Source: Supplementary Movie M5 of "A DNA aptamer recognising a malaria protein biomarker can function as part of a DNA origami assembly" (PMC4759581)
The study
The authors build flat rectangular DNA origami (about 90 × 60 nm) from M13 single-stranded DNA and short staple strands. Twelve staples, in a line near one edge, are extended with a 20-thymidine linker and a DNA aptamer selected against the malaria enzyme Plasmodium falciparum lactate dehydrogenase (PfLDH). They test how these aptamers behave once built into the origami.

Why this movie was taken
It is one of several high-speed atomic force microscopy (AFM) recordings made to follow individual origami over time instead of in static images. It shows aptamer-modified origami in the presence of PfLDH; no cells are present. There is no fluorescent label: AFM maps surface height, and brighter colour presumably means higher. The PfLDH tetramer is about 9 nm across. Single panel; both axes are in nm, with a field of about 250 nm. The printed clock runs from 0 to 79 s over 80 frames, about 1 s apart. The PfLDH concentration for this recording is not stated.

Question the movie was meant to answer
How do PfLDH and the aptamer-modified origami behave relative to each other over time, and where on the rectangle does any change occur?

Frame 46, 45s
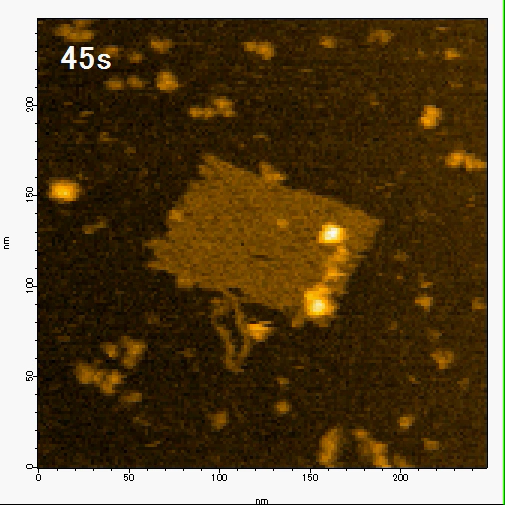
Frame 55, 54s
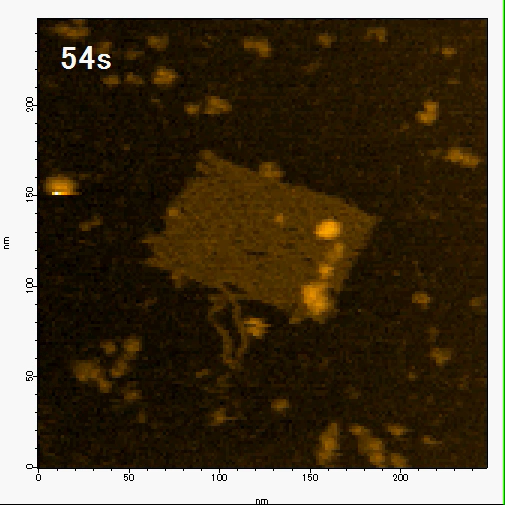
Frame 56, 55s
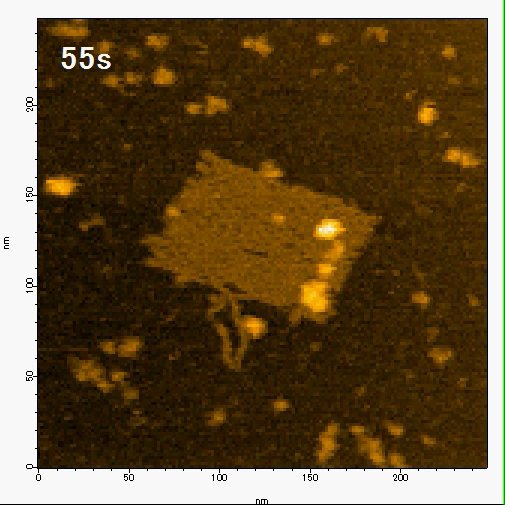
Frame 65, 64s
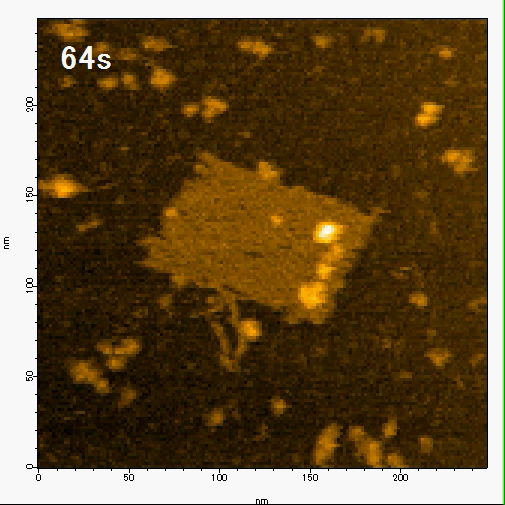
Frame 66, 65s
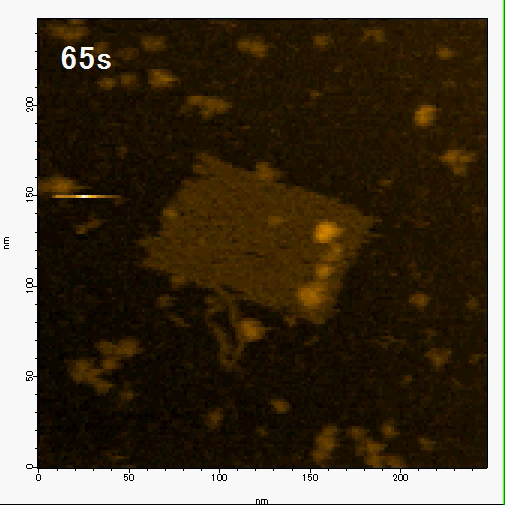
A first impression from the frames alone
The corner enzyme's final height drop coincides with a protein-height scan streak at the level of its lower half. Seen: the corner peak drops between 55s and 56s. At 56s a bright single-line streak runs from the field edge to about the loop base, at roughly 86-87 nm on the vertical axis, a few nm from where the peak's centre should be. Unlike at 54s and 65s, the height scale is not compressed, so the streak is no taller than an enzyme. Inference: the tip may have picked up the peak material and carried it into the start of the next line, so this would be tip-driven removal and not a natural off-event. The decline from 47s shows the site was already changing.

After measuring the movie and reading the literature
Microscope tip probably pulled off part of enzyme
The last of two losses of protein from the corner of this DNA rectangle comes in the same frame, and within a line or so, as a bright drag streak, with a new small particle left beside it, so the imaging tip probably tore material off, although the tearing itself was not seen.

The tests that would settle cause could not be run: there is no retrace record, no force series and no chemical identity. What follows is timing and position.

The authors read the bright corner particle as one PfLDH that stays bound beyond 71 s. Measured against the DNA sheet it shrinks in two stages. Its peak falls from about 3.5 plate heights to 2.5 between 46 and 53 s, with the largest one-frame edge loss at frame 48 and no long streak. It then falls to about 2.1 after 58 s.

The second stage is the finding. At 56 s the lower edge goes (26 to 7) and does not return, and the centroid moves up one line; peak height hardly changes at that instant, and total volume partly recovers at 57 s before settling. So a lobe is lost; a sharp height drop is not shown. In the same frame one line is raised to about protein height from the field edge to 100 nm. It does not touch the corner.

This movie is scanned from bottom to top, so the line was written as the tip reached the lobe's lowest edge. Pickup on the previous line or on the unrecorded return stroke fits. A new particle appears in that frame two lines above the streak, about 83 nm from the corner, with about half of the lost volume. That it is dropped material is inferred. The mobile particle by the loop is not the source: it was already recorded lower down, at unchanged height; but its move shows that the frame was disturbed before the streak.

Two other movies show clearer association. In M6 at 100 s a streak starts on the bound PfLDH along its last-scanned line, and the protein is absent in the next and final frame; the supplement attributes the loss to KCl. In M4 a streak starts on the lower half of one protein, which is reduced from then on while its neighbour is not. Altogether 3 of 4 step losses share a frame with a long streak. Conversely, most long streaks have no lasting loss, so a streak alone is not proof.

Tip-driven loss from origami is known for streptavidin (PMC7496922). New here are the enzyme-aptamer case, the near line-level timing and the possible redeposit. I put tip removal at about 70%; natural release with a coincidental streak is the main rival. The practical message is narrow: these three losses should not be used as natural unbinding without retrace data.

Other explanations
1. Natural loss between frames 56 and 57, streak coincidental (about 18%). For: decline since 47 s without long streak; low aptamer affinity (Kd 355-1725 nM in Fig. S15). Against: match of line, height and new particle; M4 and M6.
2. A free or edge-stuck protein caught by the tip made the streak and the new particle, independent of the corner (about 10%). For: new particle is as tall as other small mica particles; PfLDH was added in solution. Against: simultaneous permanent corner loss.
3. Mobile loop particle dragged (under 3%). Against: already recorded at the loop tip before line 90, height unchanged.
4. Feedback or display glitch (under 3%). Against: protein-height plateau, sharp end, uncompressed display. 
Caution for all: most long streaks have no loss. Of 16 census entries in M4-M6, 4 belong to the 3 loss frames (M6 frame 101 gives two); M6 frame 86 and M4 frame 7 are clear examples without lasting bound-protein loss.

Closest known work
PMC7496922 (opened, passages read), the nearest: HS-AFM scanning dissociates streptavidin from biotinylated DNA origami; lateral force on rising protein edges suggested. Same: tip-driven loss of protein from origami. Left as new: an aptamer-bound enzyme, one loss placed at about one scan line, and a possible redeposited fragment.
PMC11475364 (opened, passages read): tip-induced off-rates for streptavidin on origami; population statistics, not a traced event.
PMC10077026 (opened, passages read): larger feedback error on retrace than trace, which makes an unseen return-stroke pickup plausible; different subject.
PMC3835868 (abstract opening only): intentional pickup of nanometre objects by modified tips.
PMC4759581: source paper, does not report it.

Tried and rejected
Peak height as readout of the 55-56 s step: within noise, replaced by edge volume and centroid. Display compression: removed by normalising to the plate. Mobile particle as streak source: rejected by scan order. My earlier reading that M6's protein is cut off above the streak was wrong: row profiles show all its usual rows (68-71) in frame 101; the streak lies on row 68, its last-scanned bright line. M6 signal also dips and returns without lasting loss (frames 15-17, with a streak starting near the protein in 15; and frame 96, without a census streak on it), so dips are not always removal. No formal chance probability is claimed: the match was chosen after seeing the data.

